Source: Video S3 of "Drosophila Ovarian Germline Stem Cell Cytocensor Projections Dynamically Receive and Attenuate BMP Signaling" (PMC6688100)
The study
Germline stem cells sit at the anterior tip of the germarium, against somatic niche cells (cap cells) that supply the BMP ligand Dpp. Daughters that leave the niche become cystoblasts, then 2- and 4-cell cysts. The authors compare gene expression in stem cells and their daughters, and study the germ cell cytoskeleton and its relation to Dpp signalling.

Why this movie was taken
It is part of the basic description of actin in living, untreated germ cells. Ovarioles from 3-5 day old adult females were imaged ex vivo by confocal microscopy. LifeAct.GFP, expressed only in the germline, labels F-actin; somatic cells do not express it. Single greyscale panel, with cell types not labelled. If Video S3, each frame is a maximum projection over 3 µm. Printed clock (min:s) runs from 00:00 to 98:00 over 141 frames, about 42 s apart. Scale bar 5 µm.

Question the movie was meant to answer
How is F-actin arranged at the edges of early germ cells, how does it change over time, and does this differ between cells or between sides of a cell?

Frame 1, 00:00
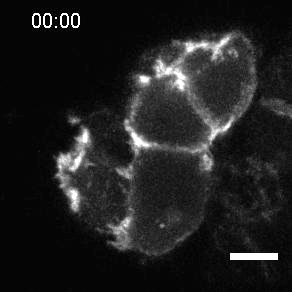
Early germ cells at the tip of a fly ovariole normally touch unlabelled somatic cells: cap cells that present Dpp at the anterior, and escort cells that wrap the stem cells' daughters. Dpp received at the cap cell contact keeps a stem cell undifferentiated, while a daughter displaced from it begins cyst formation. Beneath each germ cell's membrane, an actin cortex holds shape and tension, and local assembly can push out protrusions. Because only the germline makes LifeAct.GFP, any actin reaching into the dark surroundings must belong to germ cells, and the movie can show whether it is stable or rebuilt over minutes.

At the start the cells are closely packed, rounded to polygonal, with no cleavage furrow visible, and their actin is polarised. The leftmost cell concentrates F-actin in ragged clumps along its outer edge and in tufts near its neighbour, while the large cell beside it has a thin, smooth cortex. The upper cells carry dense patches on one side and where cells meet; at shared borders, both cortices contribute. The ragged outer edge probably faces the niche, making its owner a candidate stem cell, but without a cap cell marker this is a guess. Protrusion, contact-driven cortex assembly or membrane ruffling could each produce these clumps.

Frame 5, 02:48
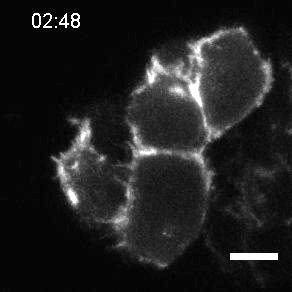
The germ cells are rebuilding actin at their free edges within a minute or so, while keeping it at the borders they share. On the middle upper cell, compact clumps spread into a ruffled mesh and then sharpen into spikes within three minutes, as expected if filaments are repeatedly assembled and dismantled, probably by branched nucleation through Arp2/3. The candidate stem cell remains polarised: one dense patch on its outer edge persists, while the clumps beside it thin into a tapered extension with fine spikes.

The border between the two upper cells narrows from a broad band to a thin line but keeps a bright wedge at one end. The wedge may be a stable contact site; the narrowing could be real tightening, or just an oblique membrane turning upright within the projection.

The large cell's cortex is less quiet than I first said: its free sides now carry short fringes, so dynamic actin is not exclusive to the candidate stem cell.

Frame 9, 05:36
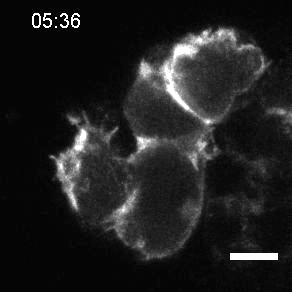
The upper outermost cell has switched from a quiet polygon to a strongly contracting, lobed cell. It first rounded up and pushed into its neighbour, then within one 42-second step its far side bulged into a smooth, thin-rimmed lobe while its outer edge became thick and scalloped. This resembles blebbing: probably myosin tenses the dense cortex and cytoplasm is forced out where the cortex is weak. Actin-driven ruffling is an alternative, especially along the scalloped edge, and one time point cannot show whether the lobe retracts.

The wedge at this cell's border has lengthened into a bright arc, so it was not a fixed contact site. Nor do all shared borders keep their actin, as I claimed: between the middle and large cells the continuous line broke up, leaving a dense corner and a spiky tuft, though tilting membranes could contribute.

The candidate stem cell keeps its actin-rich outer side while fine spikes fan out from its tip, so the polarity outlasts individual protrusions.

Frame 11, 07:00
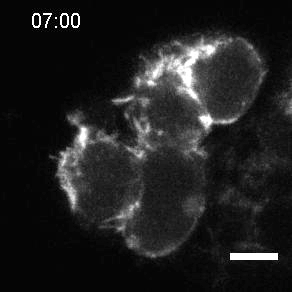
The outermost upper cell has retracted its lobe, as a bleb would. By 06:18 coarse actin had replaced the lobe's thin rim and the cell body had drawn in. By 07:00 the cell had filled out again on that side under a smooth, thin cortex while pulling back from its neighbour. This fits a weak cortex regaining actin, contracting and yielding again, though myosin is not visible here.

The middle cell changed just as fast: its single tuft broadened into spikes, then ruffles covered its outer edge, with clumps and a thin straight process on the side facing the candidate stem cell. Some of the ruffles may belong to the outermost cell. Its border with the large cell regained a nearly continuous actin line, then lost it within 42 seconds, while the corner it shares with the outermost cell grew denser.

The candidate stem cell rounded up and bulged into the large cell. Its spike fan collapsed to a knob, yet its outer side stayed actin-rich.

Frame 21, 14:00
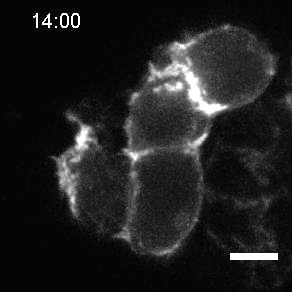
The germ cells are swinging from ruffling back to a tense, continuous cortex, and their shared borders recover most clearly. The middle cell loses its ruffles and thin process by 10:30 and takes on a compact outline. Its border with the large cell, broken at 07:00, becomes a continuous line that lasts to 14:00, so the earlier loss was temporary. The candidate stem cell's bulge flattens as its border with the large cell straightens, as if tension across it had evened out.

The outermost cell gathers dense actin along its border with the middle cell; by 14:00 its free side has thinned and rounded outward. The middle cell now has actin patches lying inside its outer edge, and a faint inner arc beneath a small lobe near the large cell. The patches could be old cortex left behind by a bleb, but a second optical slab of the same germarium, on the same clock, shows a third upper cell here and clumped, partly ring-shaped actin beside the patches. They may therefore belong to a slanted border between two germ cells.

Only the candidate stem cell keeps the same actin-rich outer side throughout, which favours a stable local cue, possibly niche contact.

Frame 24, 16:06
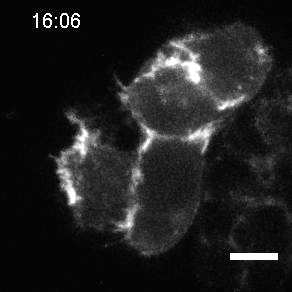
The actin lying inside the middle cell's outer edge disappears as dense actin builds along the edge itself. The inner patches shrink and fade to a haze by 15:24, and the small lobe's inner arc has gone by 14:42. In other blebbing cells, old cortex is degraded while new cortex forms beneath the detached membrane (PMC12699424), so this is possible here. However, the second optical slab still holds dense clumps in the same part of the cell at 16:06, so the patches may simply have shifted out of this volume along a slanted border with the third upper cell.

The pressure balance with the large cell has also reversed. The large cell briefly bulges into the middle cell, the border then flattens, and by 16:06 the middle cell bows into the large one. Their contact shortens as its corners peel apart, leaving actin concentrated at both ends, where cortical tension probably pulls.

The continuous borders I described at 14:00 were short-lived: the one with the outermost cell thins centrally, and the candidate stem cell's border with the large cell becomes patchy. The candidate keeps its actin-rich outer side and tapered extension.

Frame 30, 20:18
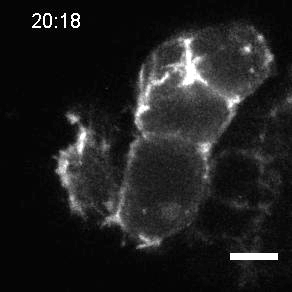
A third upper cell appears to bulge into view beside the middle cell, which makes the middle cell look as if it is blebbing. The middle cell's outer edge is smooth at 17:30, ruffled at 18:12 and drawn into a dense line at 18:54; then a dim lobe stands beyond that line within 42 seconds. By 20:18 the lobe has a thin, smooth rim, while jagged actin crosses its base and converges on the junction with the outermost cell. In the second optical slab, a separate cell with its own cortex lies there at 00:00 and matches the lobe's outline at 20:18, so the jagged line is most likely a border between two cells. An actin ring about 1.7 µm across sits beside that border in the second slab. LifeAct labels cortex and ring canals but not the fusome in germline cysts (PMC11058685), so this is probably a ring canal joining cyst sisters.

The large cell shortens, broadens and gathers a spiky actin tuft at its far end. Its border with the middle cell fades, then returns as a thin line bowed toward the middle cell, so the pressure balance has reversed again.

The candidate stem cell narrows and, from 18:54, draws away from the large cell in this volume except at one actin-rich corner. The two still meet in the second slab, so this is a partial retreat rather than loss of contact. Its outer-side actin persists.

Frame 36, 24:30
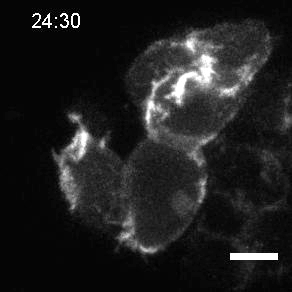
The third upper cell expands across the middle cell, and actin builds up in layers where they meet. At 22:24 ruffles and spikes radiate from the dense junction into the third cell; by 23:48 they recede, and that cell swells smooth and thin-rimmed, reaching further out by 24:30. A band still marks its base, while a second, hooked band assembles from scattered clumps on the middle cell's side. The hook lies over the dense border actin seen in the second optical slab, which included a ring at 20:18, so it is more likely a slanted part of this border or its probable ring canal than cortex recoiling into cytoplasm. The line dividing the third cell from the outermost cell breaks up.

The outermost cell extends a pointed, actin-rich tip, then replaces it with a smooth, rounded end.

The large cell rounds into an egg shape, its far tuft becoming a smooth cap, as if cortical tension had spread evenly.

The candidate stem cell widens and meets the large cell again across an actin-poor border, so their gap in this volume was temporary. Its outer-side actin persists.

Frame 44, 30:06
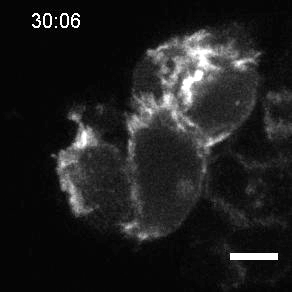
The upper cells are shifting past one another: the outermost cell leaves this volume and the middle cell moves into its place. The outermost cell's visible area falls from roughly 30 to 10 µm², though it remains in the second optical slab, while the middle cell rounds up and shifts about 2 µm away from the candidate stem cell. The third cell's thin rim frays by 26:36, and by 27:18 it has shrunk and filled with a coarse mesh, thick-rimmed at 28:00. By 30:06 a smaller smooth lobe bulges beside that mesh, as if weak cortex were yielding, though depth movement may contribute. Meanwhile the hooked band breaks into beads and re-forms as a dense bar along the middle cell's edge, next to the border actin of the second slab.

The middle cell draws away from part of the large cell, whose exposed end becomes ruffled. Their remaining corner stays actin-rich, perhaps anchoring them.

The large cell also rebuilds a spiky cortex facing the candidate. From 27:18 a dim lobe appears beside the candidate's tapered extension; it matches a second germ cell that lies alongside the candidate in the second slab, so it is not a bleb. The candidate's outer-side actin persists.

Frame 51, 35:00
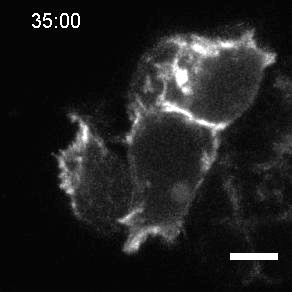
The middle cell rebuilds its cortex after moving past its neighbours, and its border with the large cell seals again. Dense actin encircles it at 31:30 as the third cell beside it swells smooth and dim; by 33:36 a coarse mesh refills that cell. The dense bar then shrinks to a clump, with a thin new edge beyond it at 35:00. This resembles old cortex being overrun and dismantled, but the clump lies against the thick actin that marks the border between these two cells in the second optical slab, so it may be the edge of that slanted border. The frayed border with the large cell becomes a continuous, dense, nearly straight line from 34:18, probably adhesion restored under tension from both cortices.

The large cell reshapes its far end from rounded to tapered, then to an actin-rich, two-pronged end with a concave edge by 35:00, through either protrusion or retraction from anchored points. The faint round body inside it persists; it may be a spectrosome, and as this cell has no polarised outer cap it could be a cystoblast.

The candidate stem cell draws away from part of the large cell. Its outer-side actin persists but thins toward one end, so the polarised domain is itself remodelled.

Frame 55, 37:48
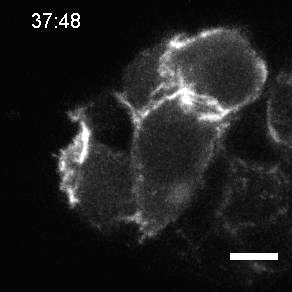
The middle cell rounds up as the clump inside its edge disperses. The clump stretches into two linked foci by 35:42, fragments at 36:24, and by 37:48 only the dense junction with the large cell remains nearby. Dismantling of shed cortex could do this, but the second optical slab keeps thick actin along the same border throughout, so the clump may have moved out of this volume instead. Meanwhile the middle cell's ruffled outer edge smooths into a thin rim and bulges outward, while the third cell beside it loses its mesh and turns smooth and dim. Contraction could drive both swellings, though myosin is unseen.

The sealed border I took for restored adhesion was short-lived: it breaks centrally at 36:24, then becomes several strands with gaps, from either separating cortices or tilted, overlapping membranes. The large cell rises to a peak at this junction and gains a continuous actin line against the third cell. Its far end loses one prong within 42 seconds and fills in the concavity, so that shape was transient.

The candidate stem cell condenses part of its outer-side actin into a dense bar, remodelling the domain without losing polarity.

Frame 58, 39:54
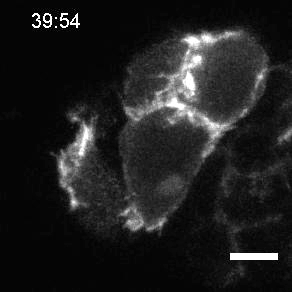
Actin is thickening along the border between the middle and third upper cells while the third cell enlarges. The middle cell's edge there loosens into a mesh at 38:30 and sends spikes toward the third cell at 39:12; by 39:54 the middle cell has narrowed and dense clumps lie just inside a thinner boundary line. These clumps coincide with ring-bearing border actin in the second optical slab, so they probably belong to the slanted border and a ring canal rather than to cortex pulled into the cytoplasm. The opposite size changes could reflect contraction, exchange through a bridge or a shift in depth. On the middle cell's free side, a thin rim has lifted beyond a dense inner line, which looks like a small bleb.

The separated strands between the middle and large cells merge into one band, and the large cell's peak relaxes into a dome, so the gaps closed within about two minutes. The large cell bulges toward the candidate stem cell under a thin cortex and gathers actin clumps at its far end.

The candidate narrows. Its dense bar frays and its extension briefly forms a loop, yet its actin stays concentrated on the outer side.

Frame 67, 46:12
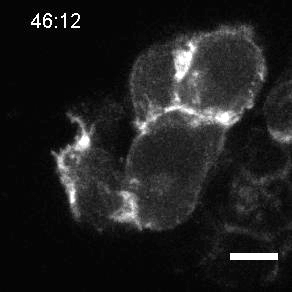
Dense actin twice appears and fades just inside the middle cell, while its boundary with the third upper cell is rebuilt. Clumps align into a bar at 40:36, form a beaded mass deeper in the cell by 42:00 and become haze at 43:24, as spikes cover a dense boundary. A second inner strand appears at 44:06 and has largely faded by 46:12. Both lie over dense, partly ring-shaped actin between the same two cells in the second optical slab, where it persists as they fade. They are therefore most likely parts of a slanted border and its probable ring canal moving through this volume, although some turnover within minutes remains possible. New boundary actin then concentrates in a dense wedge, leaving the lower part thin.

The large cell loses its taper and broadens, while actin gathers at its corner with the middle cell, perhaps anchoring the contact.

The candidate stem cell fills out and touches the large cell again. A fine straight process comes and goes from it, and dense actin builds at that contact, from either cell. Its outer-side actin persists.

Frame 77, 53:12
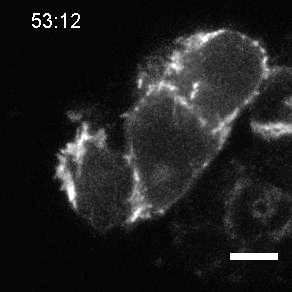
The third upper cell drops largely out of this volume, and the middle cell spreads across the space it leaves. Their shared boundary first thickens into ruffles. By 51:06 a dense bar has condensed just inside the middle cell, as spikes point toward the third cell and the middle cell's opposite end stretches into a ruffled tip. Between 51:48 and 53:12, the third cell shrinks here to a dim mesh and the bar to a short rod. In the second optical slab that cell stays large, with its own cortex and dense border actin beneath the rod. So it tilted or contracted away rather than emptying, and the rod is probably the last part of their slanted border still in view, not abandoned cortex. The middle cell's extended tip is now blunt, under a beaded cortex.

The large cell rises into space beside the shrinking lobe. Its clump against the candidate stem cell spreads along the contact into a line by 48:18 and largely persists, perhaps as adhesion strengthens.

The candidate rounds up, and its extension breaks into patches. Its outer-side actin broadens into a ruffled mesh, so polarity survives another protrusion's loss.

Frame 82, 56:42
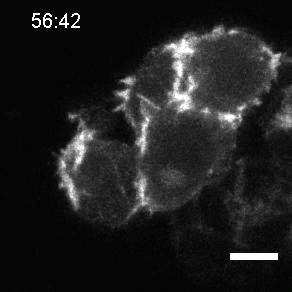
The third upper cell returns to view as actin is rebuilt along its border with the middle cell. The rod inside the middle cell disperses to haze by 53:54. The third cell then expands, smooth and dim, while ruffles at the border condense into a dense band, which pulls into a single straight line at 56:00, anchored by actin-rich corners, as expected for two cortices under tension. A fresh loop of actin on the middle cell's side at 56:42 lies beside an actin ring in the second optical slab, seen almost face on, so it is probably part of a bridge between these cells rather than cortex about to be shed. The third cell's far edge recruits actin into stubby spikes, and the middle cell's blunt opposite end becomes ruffled again.

The large cell flattens against the middle cell as their border fades centrally, then returns as patches with a dense corner.

The candidate stem cell rounds up and extends its contact with the large cell, retaining its outer-side actin.

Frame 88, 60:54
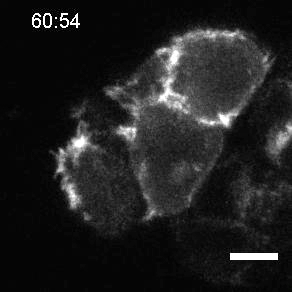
The border between the middle and third upper cells splits and rejoins as the third cell passes from swelling to retraction. The loop at the border folds back into one band by 58:06. A second strand then stands clear on the middle cell's side with a dense foot at 59:30, and loosens to haze by 60:12. It runs over the dense, ring-bearing actin of the second optical slab, so a face of a slanted border, or a ring canal's rim, explains it at least as well as cortex being shed and dismantled. As it disperses, actin mesh fills the smooth third cell, which has shrunk here by 60:54, and a single band re-forms at its base. Renewed cortex assembly may let that cell contract, though movement in depth could look similar.

The middle cell's ruffled far end becomes a smooth, continuous cortex, and the cell bows into the large cell across a border anchored by the same dense corner.

The large cell tapers. Its actin line against the candidate stem cell thins, leaving a spiky clump at one end, so my suggestion of strengthening adhesion looks doubtful. The candidate's outer-side actin becomes patchy and spiky but keeps its polarity.

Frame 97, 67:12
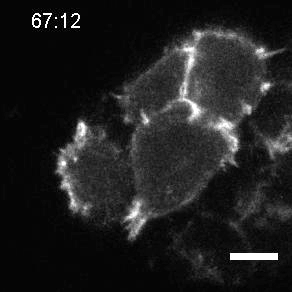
The middle cell contracts as a whole and relaxes while the third upper cell swells beside it. At 61:36 a thick, ragged cortex encircles the rounded middle cell; by 63:00 that ring has thinned in places and the third cell has swollen smooth. If the two are joined by an open bridge, contraction of one could fill the other, but no flow is visible. Beads beside their boundary at 64:24 dwindle to one clump by 65:48 and leave haze at 67:12; they lie over the dense border actin of the second optical slab, so they were probably part of a tilted border. The boundary then tightens into a thin, straight line meeting the large cell at a three-way junction, as three separate cells under tension would. The middle cell's free-side band breaks into foci, one carrying a straight, filopodium-like process.

The large cell rounds up by 64:24, then broadens, growing ruffles near the middle cell and stout prongs toward the candidate stem cell. Its faint round body is lost here but a matching body is visible in the second slab at 67:12, so it only moved in depth.

The candidate's outer-side actin changes texture but keeps its polarity. In the second slab it is a smooth, dense line with a round body pressed against it by 64:24-67:12. A stem cell's round spectrosome normally abuts the cap cells (PMC8489027), so this side probably faces the niche.

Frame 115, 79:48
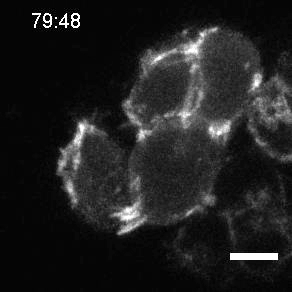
The third upper cell goes through another contraction and relaxation, and part of what seems to be a fourth cell comes into view beneath it. The third cell shrinks behind a spiky tip by 69:18, and by 75:36 thick, ragged actin encircles it while the middle cell also narrows under dense cortex. By 77:42 the third cell has expanded again, and a small, dim bulge lies beyond an actin strand at its base. In the second optical slab another cell with its own outline occupies that place, so the strand is probably a border and the bulge the upper face of a sister cell, not cytoplasm escaping past cortex. The border with the middle cell persists throughout and splits into two strands by 79:48, which would suit two cortices parting, although a tilted membrane could look similar.

The candidate stem cell's outer-side actin has a dense line inside a ragged edge. The inner line follows the smooth, dense cap of the second slab and the ragged part lies beyond it, so this may be one niche-facing cap with short protrusions seen at two depths. The candidate's contact with the large cell opens in this volume by 75:36; at 79:48 thick actin bundles span their remaining lower contact, perhaps as bridging protrusions.

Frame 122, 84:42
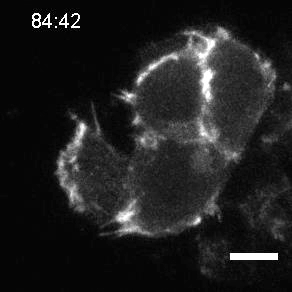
The middle cell and its upper neighbour resolve their doubled border into one taut, actin-rich contact. The strand on the middle cell's side breaks into haze by 81:12, leaving a single line that straightens by 83:18 and thickens by 84:00. A tilted border turning upright would fit, as would old cortex being dismantled while new cortex assembles, so my idea that the cells were parting looks less likely. By 84:42 the lower half loosens into mesh again.

The middle cell replaces a dense free-side patch with ruffles and lengthens along the large cell, forming a clear three-way junction. The neighbour, either the third upper cell or the sister beneath it, now has a dense outer line with a dim rim beyond. The rim overlies another upper cell in the second optical slab, so it is more likely that cell's edge than a bleb.

The large cell's faint round body is visible again; it had been in the second slab meanwhile. The large cell's bundles against the candidate stem cell persist as spikes reaching beneath it. The candidate extends a filopodium-like process within about 90 seconds, and its outer actin merges into a ragged mesh, still polarised.

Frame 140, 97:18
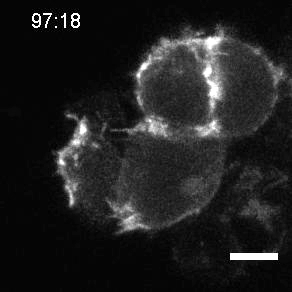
The middle cell and its upper neighbour round up against a border that persists, while actin briefly bridges the large cell and the candidate stem cell. The neighbour's dense outer line breaks into foci by 86:48 and is rebuilt by 91:00. Near its border with the middle cell, a strand splits inward; a short rod then stands inside the cell at 95:12 and leaves only haze by 97:18. At 95:12 the rod overlies the rim of an actin ring in the second optical slab, so it is most likely the edge of a ring canal passing through this volume rather than shed cortex. That would make these cells cyst sisters joined by a bridge.

The middle cell withdraws its tapered end from along the large cell after 91:00 and becomes smooth and rounded. The large cell narrows, then broadens under a thin cortex; its border with the neighbour is a continuous line at 95:12, but keeps dense actin mainly at its corners by 97:18.

The candidate loses its straight process by 86:48 and later carries a hooked one. At 95:54-96:36 an actin bundle stretches from the large cell's corner to the candidate's extension, then shortens to a straight process by 97:18. The candidate's outer-side actin has stayed polarised throughout, consistent with a lasting niche cue, though the niche itself is unlabelled.

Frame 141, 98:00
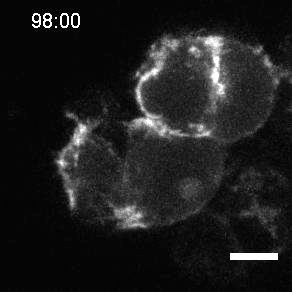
The middle cell's upper neighbour redistributes its cortex within a single 42-second step. On its free side, patchy actin becomes a dense, smooth line that curves inward, leaving ragged actin outside it. The cortex has probably contracted and pulled away from part of the membrane, though myosin is unseen and a folded edge could look similar. New clumps lie inside this cell, one near its junction with the middle cell and one just inside its border with the large cell. Near the first, the second optical slab shows a ring and scattered clumps, so that one is probably bridge or border actin rather than shed cortex.

Along the border with the large cell, corner actin is joined by a continuous line again, while the border with the middle cell stays dense only in its upper half. The straight process at the large cell's corner collapses into a cap, and the spikes at its lower contact with the candidate stem cell compact into a patch.

The candidate keeps its hooked process and outer-side actin, and in the second slab a round body still sits against that side. The movie therefore ends with rapid turnover in every cell, but with the most durable polarity in the candidate.

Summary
Early germ cells hold their shape with a cortical actin layer that they continually assemble, contract and dismantle. Over 98 minutes the candidate stem cell kept F-actin along one outer side in every frame, while remaking its spikes, ruffles and extension. A second optical slab of the same germarium shows this side as a smooth, dense actin line, often with a round body against it. A round spectrosome abutting the cap cells is typical of stem cells (PMC8489027), so it is very probably a stem cell with its actin facing the niche. A second germ cell beside it continues the same line. The large cell has a round body but no such cap and may be a cystoblast.

The upper group contains at least three cells, probably four. The middle cell can be followed throughout; the outermost cell left this volume by about 30:00, and a third cell beside the middle one swelled into and out of it. Actin rings about 1.7 µm across at their borders are probably ring canals, so these cells are probably a cyst. The outermost cell's bulge at 05:36-07:00 looks like a true bleb; most later "lobes" are neighbouring cells. Actin that seemed stranded inside cells mostly lies over this border actin, so it is poor evidence for shed cortex. No division was seen. Myosin drive is a guess.

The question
The movie largely answers this. F-actin forms thin cortex, dense patches, ruffles, spikes and border lines, often concentrated at cell corners, and is remodelled within 42 seconds to a few minutes. Cells and sides differ. The candidate's outer side is brighter than its interior in all 141 frames, and its pattern around the cell edge is more persistent than the middle cell's (correlation 0.62 against 0.40 over 39 minutes). The upper cells' dense regions move between free edges and shared borders. The large cell is usually smoother, with actin at corners and changing bundles against the candidate. Without niche or differentiation markers, cell identities remain inferred.

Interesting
1. The candidate's extension repeatedly lies at nearly the same corner (00:00, 16:06, 37:48, 98:00). In the second slab the niche-facing actin line continues there along the neighbouring germ cell, so two cells may share one niche-contact actin domain. I am fairly sure of the position, less so of which cell owns the extension. Cap cell and E-cadherin markers with single-cell labelling would test this.

2. Middle and third cells sometimes change apparent size in opposite directions (37:48-39:54, 61:36-63:00), and a probable ring canal joins them. They could exchange cytoplasm as one contracts; independent contraction or movement in depth is equally possible. I am moderately confident of the cyst and have low confidence in exchange. Full-depth volumes, a ring canal or fusome marker and photoactivated tracer would decide.

3. Thick cortical rings (31:30, 61:36) come and go in the upper cells, alternating with smooth rims. In later germline cysts, waves of cortical F-actin accompany blebbing (PMC7941016), so similar contractile activity may start this early. My confidence is moderate. Membrane and myosin markers with LifeAct, then Rho kinase inhibition, would test it.

